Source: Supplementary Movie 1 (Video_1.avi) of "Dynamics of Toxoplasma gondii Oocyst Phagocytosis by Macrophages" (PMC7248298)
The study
The authors present single oocysts of the parasite Toxoplasma gondii (the tough environmental stage, about 13 × 11 µm, containing two sporocysts when sporulated) to mouse RAW 264.7 macrophage-like cells, and follow the interaction cell by cell.

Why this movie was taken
It illustrates the optical tweezers method. Untreated macrophages adhere to a glass-bottom dish at 37°C; sporulated oocysts (type II Me49 or type III VEG; which one is not stated) are added and allowed to settle. An infrared laser (1,064 nm) is used to trap an oocyst and move it towards a macrophage; the protocol calls for about 10 s of contact before the laser is switched off. Single panel, live microscope view, no fluorescent marker described; the orange-yellow tint is not described as reporting anything. Printed labels give laser state (on/off) and time, from 0 to 40 sec, probably about one frame per second. Playback is 4 frames per second. Scale bar 10 µm.

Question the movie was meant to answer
How well can the laser trap control the position of a single oocyst relative to a macrophage, and what do the oocyst and the cell do while the laser is on and once it is off?

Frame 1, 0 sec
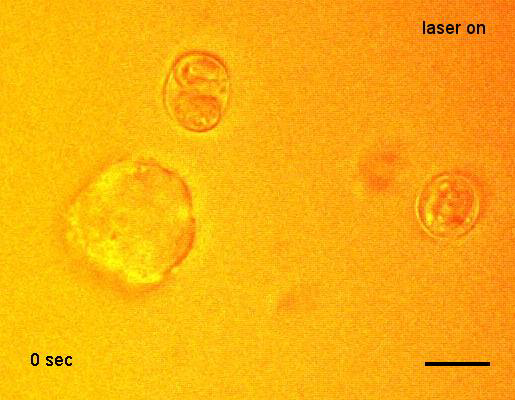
A resting macrophage-like cell and sporulated *Toxoplasma* oocysts share the dish, not yet touching, with the trap already on. The oocyst nearest the macrophage shows its two sporocysts, packed one above the other inside a thin, smooth, refractile wall. Each sporocyst normally holds four sporozoites, the infective forms, although they cannot be counted here. The wall is a layered, protein-rich shell that lets the parasite survive for months in soil and water. A second oocyst lies farther off and looks rounder, probably because it is tilted or seen end-on. The blurred bodies are out of focus and cannot be identified.

The RAW 264.7 cell is about 20 µm across, wider than an oocyst is long, with a granular interior and an uneven edge that suggests membrane folds. Macrophages normally sample particles through surface receptors, then use actin to wrap and engulf them; for this cell line and this parasite, uptake is largely blocked when actin assembly is inhibited (PMC5027544). A particle this large and stiff is a demanding target, and an oocyst cannot swim to its host cell, so contact would otherwise depend on chance settling or on the macrophage reaching out. The infrared trap pulls a refractile object toward its focus and so sets when and where they meet. A gap of roughly 7 µm still separates the nearer oocyst from the macrophage, and this frame alone does not show which oocyst is held.

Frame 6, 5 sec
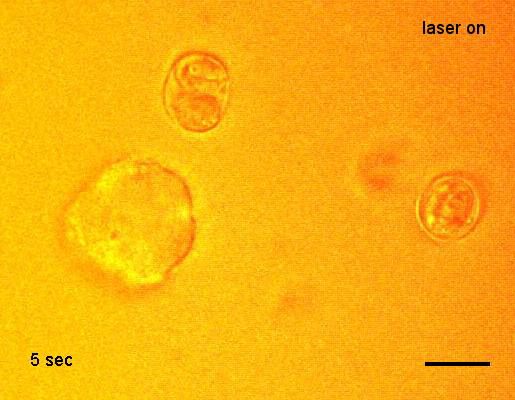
The oocysts and the macrophage hold their places for these five seconds, so the trap has not yet brought them together. The nearer oocyst keeps its position and its gap of about 7 µm from the cell, although the laser is on. That stillness does not prove it is held: the farther oocyst also stays within about 0.3 µm, and a body this large, resting near the glass, should diffuse less than a micrometre in this time. The farther oocyst's internal pattern does drift slightly more than the nearer one's, so it is probably rocking a little and lies more loosely.

Within the nearer oocyst, a small cluster of bright granules in the sporocyst closer to the macrophage flickers and shifts from second to second. The rest of that sporocyst, the other sporocyst and the outer wall stay still, so rolling or a focus change fits poorly. Granules jostling inside the sporocyst, or sporozoites stirring, would explain it better, but single sporozoites cannot be made out.

The macrophage keeps its outline and extends no visible protrusion toward the oocyst. Receptors that have not touched the wall cannot start engulfment, but RAW macrophages have been seen to stretch extensions toward oocysts they do not yet touch (PMC5027544). That was filmed over minutes, so five quiet seconds say little.

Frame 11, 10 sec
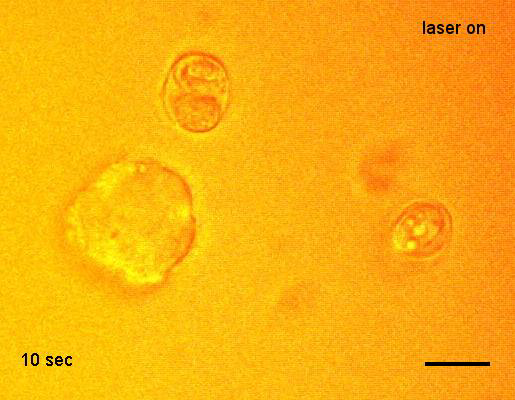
The farther oocyst is now the one being moved, and it is almost certainly the trapped one: it travels about 5–6 µm, partly toward the macrophage, while the cell, the nearer oocyst and the blurred bodies stay put. That rules out a current or stage drift, and a sporulated oocyst has no means of swimming. It moves in steps, shifting between 6 and 7 sec, pausing, then shifting again by 10 sec, as expected if the operator repositions the trap and the oocyst follows.

Its wall first fades, then its round profile becomes oblique and oval, with bright spots inside. It has probably tilted and changed height as the trap pulled it off its resting position, which supports the earlier guess that it was seen end-on. The spots could be refractile granules or parts of sporozoites.

About 30 µm still separates it from the macrophage, whose outline shows no response.

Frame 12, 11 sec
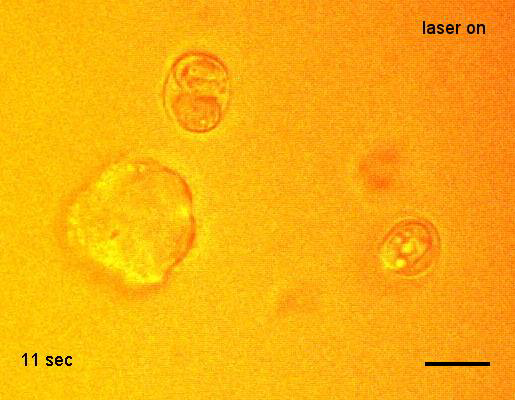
The trapped oocyst takes another step, about 3 µm in one second, while the macrophage, the untrapped oocyst and the blurred bodies stay in place. Much of this step runs sideways relative to the macrophage, so the gap closes only slightly, to about 28 µm. The oocyst is being steered along a path rather than drawn toward the cell.

Its bright internal spots keep much the same arrangement as they travel, so wall and contents move together with little rotation. The wall now looks rounder and stands apart from an inner oval that encloses the spots, probably a sporocyst; a small further tilt or height change would explain this. At this average speed, fluid drag on a body this size should be only about a piconewton or less, so easy movement suggests that the oocyst is not firmly stuck to the glass.

The macrophage shows no clear protrusion or change of outline. Macrophages of this line can reach toward oocysts before touching them (PMC5027544), but here the parasite is still more than a cell diameter away and only seconds have passed.

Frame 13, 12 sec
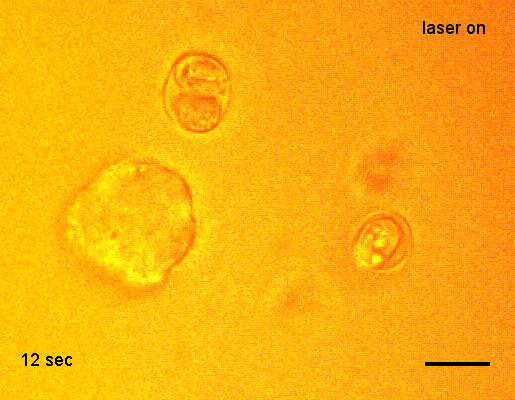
The trapped oocyst is now being carried almost directly toward the macrophage: it moves about 4 µm in one second, a little more than in the previous step, and the gap narrows to about 25 µm. The sideways movement has largely stopped, so the operator has probably turned the path toward the cell. The untrapped oocyst and the macrophage stay in place, so the force still acts on a single oocyst.

The bright spots inside the oocyst keep their pattern but turn together by roughly 15°, and the oval that encloses them, probably a sporocyst, lies closer to the leading side, with a clearer crescent between it and the trailing wall. The whole oocyst is probably rotating in the trap as it changes course; a dense sporocyst being pulled ahead of the wall cannot be excluded from this one step.

The macrophage keeps its outline, its lower lobe and even a small dark granule in place, so it shows no response to an oocyst still more than one cell diameter away.

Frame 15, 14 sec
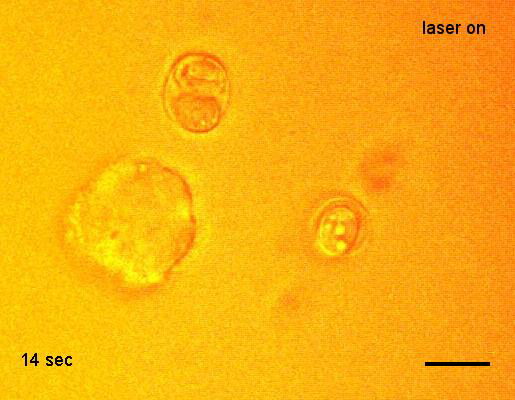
The trapped oocyst keeps closing on the macrophage at a fairly steady pace, covering about 3–4 µm each second and narrowing the gap from about 25 to 18 µm, now roughly one macrophage diameter. A small sideways shift in the last second lines it up with the middle of the cell's facing edge. It follows the trap without obvious sticking, still consistent with weak or no adhesion to the glass.

The oocyst also keeps turning as it travels: the probable sporocyst and its bright spots become more upright, rotating together by a further 15–20° within the plane of view, and the clear crescent swings from the trailing side toward one flank with them. Sporocyst and wall therefore turn largely as one body, which argues against the sporocyst being dragged ahead of the wall. The wall stays intact around its contents.

The macrophage and the untrapped oocyst hold their places, and the macrophage sends out no visible protrusion, so the approach is still driven entirely by the trap.

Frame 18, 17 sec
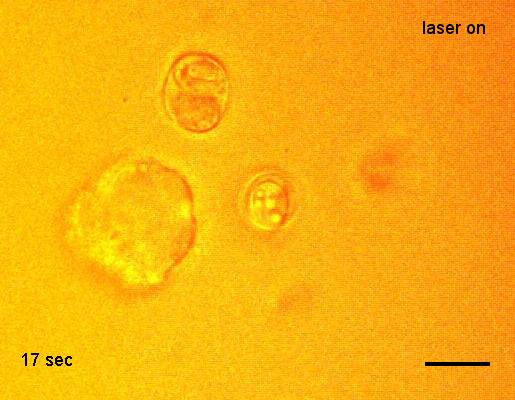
The trap has brought the oocyst most of the way to the macrophage: the parasite keeps a steady pace of about 4 µm per second, and the gap falls from about 18 to 7 µm, now less than an oocyst length. Its path first drifts toward the untrapped oocyst's side and then straightens, so it now faces a point somewhat off the middle of the cell's edge. The untrapped oocyst does not follow, even though the trapped one passes within about 10 µm of it.

The bright spots of the sporocyst keep their pattern but turn together by another 15–20° within the plane of view, and the clear crescent moves with them toward the leading side. The oocyst's outline is also smaller than a full side view would give. Elongated particles often align with a trapping beam, so the oocyst is probably standing roughly on end, with its second sporocyst hidden above or below the first, and slowly spinning about the beam. A small change of tilt may add to this.

The macrophage still shows no protrusion or change in its facing edge, so neither contact nor a visible reach toward the parasite has begun.

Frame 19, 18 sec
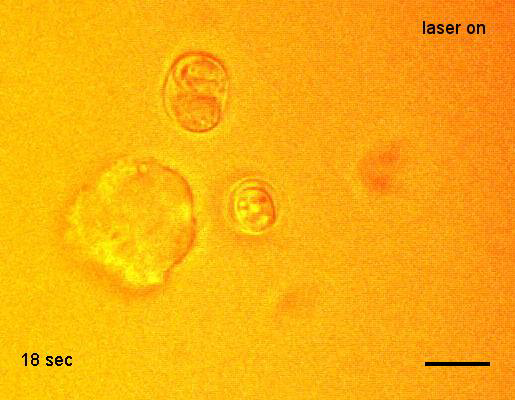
The trapped oocyst is slowing as it nears the macrophage: it moves about 2–2.5 µm this second, down from about 4 µm, and the gap closes from about 7 to 5 µm. The operator is probably easing it in. The step also bends away from the untrapped oocyst and back toward the middle of the macrophage's facing edge, so the trap can still correct the aim this close to the target.

The oocyst turns by a further 15–20° within the plane of view during this one step. Its bright spots keep the same pattern, only rotated, and the wall looks crisper, so the same face of the sporocyst is still in view at a slightly different height. The parasite is probably spinning about the trapping beam rather than rolling over. Position is therefore better controlled than orientation.

The macrophage's facing edge stays smooth and in place. With several micrometres of medium still between them, its surface receptors have no visible contact with the wall, and the cell shows no sign of reaching out.

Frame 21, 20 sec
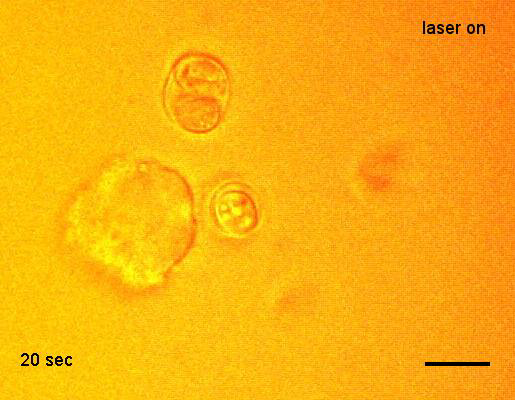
The trap is bringing the oocyst in by small, uneven steps, so that the macrophage and parasite are now about 2 µm apart but still not visibly touching. The oocyst creeps by about 1 µm in the first second and then advances about 2 µm in the next. Drag rises when a body squeezes fluid out of a narrowing gap, but that would slow the oocyst more as it gets closer. The faster second step therefore points to the operator's pacing.

The oocyst's turning has paused: its bright spots and the clear crescent keep their arrangement and direction through both steps. Spin therefore does not simply follow travel, and the operator is probably not steering it.

The part of the macrophage's edge that faces the oocyst neither bulges nor dents, so nothing suggests that the cell is reaching for it or being pushed yet. The cell is not frozen, however: its shoulder nearest the untrapped oocyst has crept outward by about 0.3 µm since the start, too slowly to notice from second to second. This is probably ordinary surface movement, because it began before the trapped oocyst moved close.

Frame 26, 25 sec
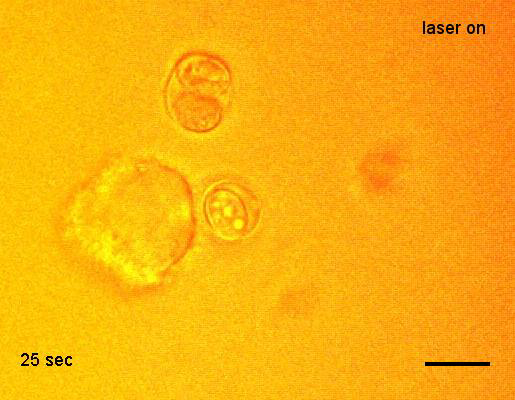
The trapped oocyst closes about half of the remaining gap, largely by tipping, and then nearly pauses about 1 µm from the macrophage. Between 20 and 23 sec its profile widens and its near wall moves toward the cell, while its middle shifts by little more than 1 µm. The sporocyst becomes a longer, slanted oval nearer the macrophage, and the clear crescent flips to the far side. The oocyst has probably tilted away from its end-on stance, showing more of its length. From 23 to 25 sec its bright spots keep their pattern. The operator may be holding the trap still, or the oocyst may already touch a thin or out-of-focus part of the cell; a visible gap in this plane cannot exclude that.

The macrophage now begins to change shape, although not toward the parasite. From about 22 sec the flank of its facing edge on the side away from the untrapped oocyst draws inward, by about 0.3 µm along the flank and nearly 1 µm where it meets the lower lobe, so the notch there starts to straighten. A faint, thin patch, possibly a small membrane fold, appears just outside that corner. The stretch of edge directly facing the oocyst barely moves.

The retraction coincides with the oocyst's arrival, but a link is unproven: macrophages remodel spontaneously, and laser heating could contribute. A slight focus change could too, since the untrapped oocyst's outline also shifts by about 0.3 µm, probably from a small rock.

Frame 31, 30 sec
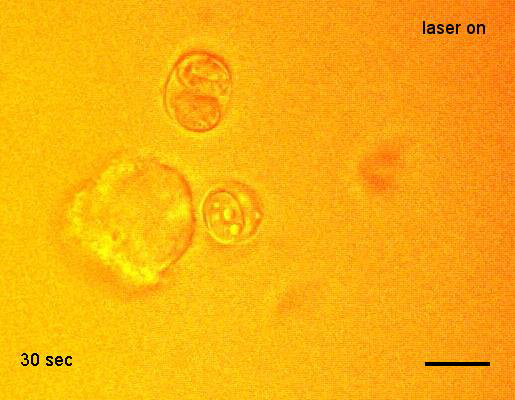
The trap now holds the oocyst beside the macrophage: its near wall creeps in by a last 0.1 µm or so, stops by about 28 sec and stays about 1 µm from the cell's visible edge. The authors' legend counts contact with the membrane from 30 sec, which fits this final standstill, although the visible gap means that touching, perhaps in another plane, remains unproven.

The oocyst is still not fixed in orientation. Its bright-spotted sporocyst keeps its pattern, but in the last two seconds the oocyst turns slightly and its profile widens by about half a micrometre on the side away from the cell, where a new bright spot appears near the wall. The oocyst is probably tipping further, perhaps bringing part of the hidden second sporocyst into view. If it were tightly bound to the macrophage, such rocking should be restrained, so any adhesion is probably still weak.

The macrophage forms no visible cup, but its flank on the side away from the untrapped oocyst keeps drawing in until about 29 sec, to roughly 0.5 µm inside its starting line, and then stops. The notch beside the lower lobe is now a straight edge. This is a retreat near the oocyst rather than a reach for it, and may be spontaneous. RAW macrophages take up to about 10 min to engulf an oocyst at 37°C (PMC5027544), so the absence of a cup does not mean that the cell has failed to recognise it.

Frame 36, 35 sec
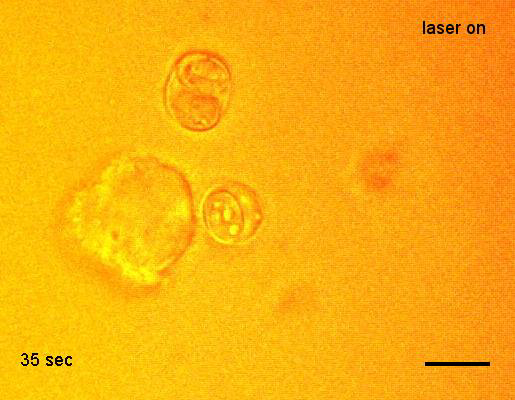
The trap keeps the oocyst parked beside the macrophage, and neither partner changes much over these five seconds. The oocyst's near wall stays about 1 µm from the cell's visible edge. It has been almost stationary since about 23–25 sec, but the authors count contact only from 30 sec, so about half of the planned 10 s has passed. Contact in this plane is still not visible.

The oocyst has also stopped tipping: its slanted sporocyst, bright spots and the spot near the far wall keep their arrangement. It has probably settled into a stable orientation in the trap, or weak bonds to the macrophage may be steadying it. Stillness cannot separate these, because a body this large would turn only a few degrees by thermal motion in five seconds. Release from the laser would be a better test.

The macrophage's flank beside the oocyst stays where its retraction left it, and the facing edge forms no cup or protrusion. Its shoulder toward the untrapped oocyst goes on creeping outward by about 0.1 µm. Any receptor binding has therefore not yet produced visible actin-driven reshaping toward the trapped oocyst.

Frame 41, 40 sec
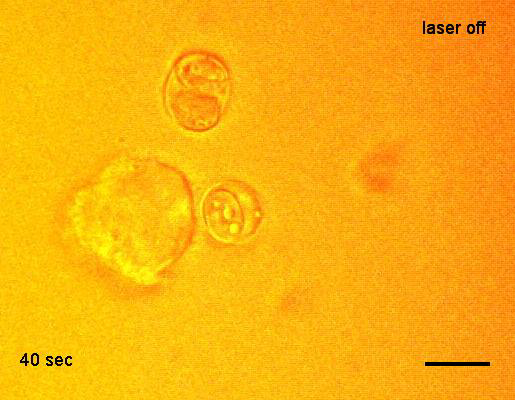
The trap lets go of the oocyst at the end of this interval, and the parasite stays where it was put. With the laser now labelled off, its near wall is still about 1 µm from the macrophage's visible edge, and the slanted sporocyst and bright spots keep their arrangement. After the 10 s of contact counted by the authors, and about 15 s almost at rest, it neither springs away nor tips back toward its end-on stance.

This does not yet show adhesion. The laser has been off for a second at most, in which diffusion would move a free oocyst only a few tenths of a micrometre. A sporulated oocyst is denser than the medium and could sink several micrometres in that time if unsupported. Its steady focus therefore suggests that it already rests on the glass, or that the cell holds it. In micropipette work, oocysts pressed gently on RAW macrophages for one minute all stayed attached (PMC5027544), but whether 10 s in a trap is enough is not tested here.

The macrophage forms no cup or protrusion toward the oocyst; its nearby flank stays drawn in, and only the shoulder toward the untrapped oocyst continues its slow outward creep. The movie thus demonstrates delivery of one chosen oocyst to within about a micrometre, but neither binding nor uptake.

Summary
A sporulated *Toxoplasma* oocyst cannot swim and normally meets a host cell by chance or when the cell reaches out. Here an infrared trap holds the refractile parasite and carries it to a chosen macrophage. The oocysts and the cell stay in place until about 6 sec, when the farther oocyst begins to move in steps. From 11 to 17 sec it is carried toward the cell at about 3–4 µm per second, while its wall and contents turn together as one body, by roughly 75° in the plane of view between 7 and 20 sec. The second oocyst, although closer to the cell, is left behind. The trapped oocyst slows from 18 sec, tips toward the cell between 20 and 23 sec, and is almost at rest from 23–25 sec. Its wall comes to a standstill by about 28 sec, about 1 µm from the macrophage's visible edge, and the authors count contact from 30 sec. At 40 sec the laser is off and the oocyst has not moved. The macrophage forms no protrusion toward the oocyst and no phagocytic cup. It does change shape: a flank beside the oocyst draws in by about 0.5 µm between 22 and 29 sec, while the opposite shoulder creeps outward slowly throughout. RAW macrophages need up to about 10 min to engulf an oocyst at 37°C (PMC5027544), and the paper's companion movie shows an uptake completed at 36 min at room temperature, so uptake would not be expected this soon.

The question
The movie answers this partly. Control of position is clear: between 0 and 25 sec one selected oocyst travels more than 30 µm, its course is corrected near the cell, and it is held within about 1 µm of the macrophage until release. The untrapped oocyst stays within about 0.3 µm, which rules out flow. Orientation is less well controlled: the oocyst spins during transport and tips at 20–23 and 28–30 sec. While the laser is on, the macrophage makes no movement toward the oocyst; the small retraction of its flank coincides with the oocyst's arrival, but one event cannot show a link. Behaviour after release is barely tested: the frame at 40 sec shows the oocyst in place, but the laser has been off for a second at most. The authors describe the final position as contact, yet a gap remains visible in this plane, which out-of-focus contact or a thin membrane fold could bridge. Direct contact, adhesion and uptake are not demonstrated.

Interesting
1. In the untrapped oocyst, a small cluster of bright granules in the sporocyst nearer the macrophage keeps flickering and shifting, while its surroundings and the wall stay still. The movement is clear and too local for a focus change; its cause is not. Granules may be jostling passively, or sporozoites may be stirring at 37°C. Fast z-stacks comparing live with heat-killed oocysts would test it.

2. The macrophage's flank retracts, and its notch beside the lower lobe straightens, just as the oocyst arrives. Spontaneous remodelling, an early response to the parasite, local laser heating or, in part, a slight focus change could explain it. The retraction is measurable but small, and its cause is unknown. Filming cells with an empty trap at the same distance, and with an inert bead, would separate these.

3. The oocyst spins and then tips in the trap, so the part of the wall that meets the cell varies. If the poles and flanks differ in curvature or surface molecules, this could affect binding. The turning is certain; any effect on binding is a guess. Repeated presentations sorted by orientation, with adhesion scored after release, would test it.

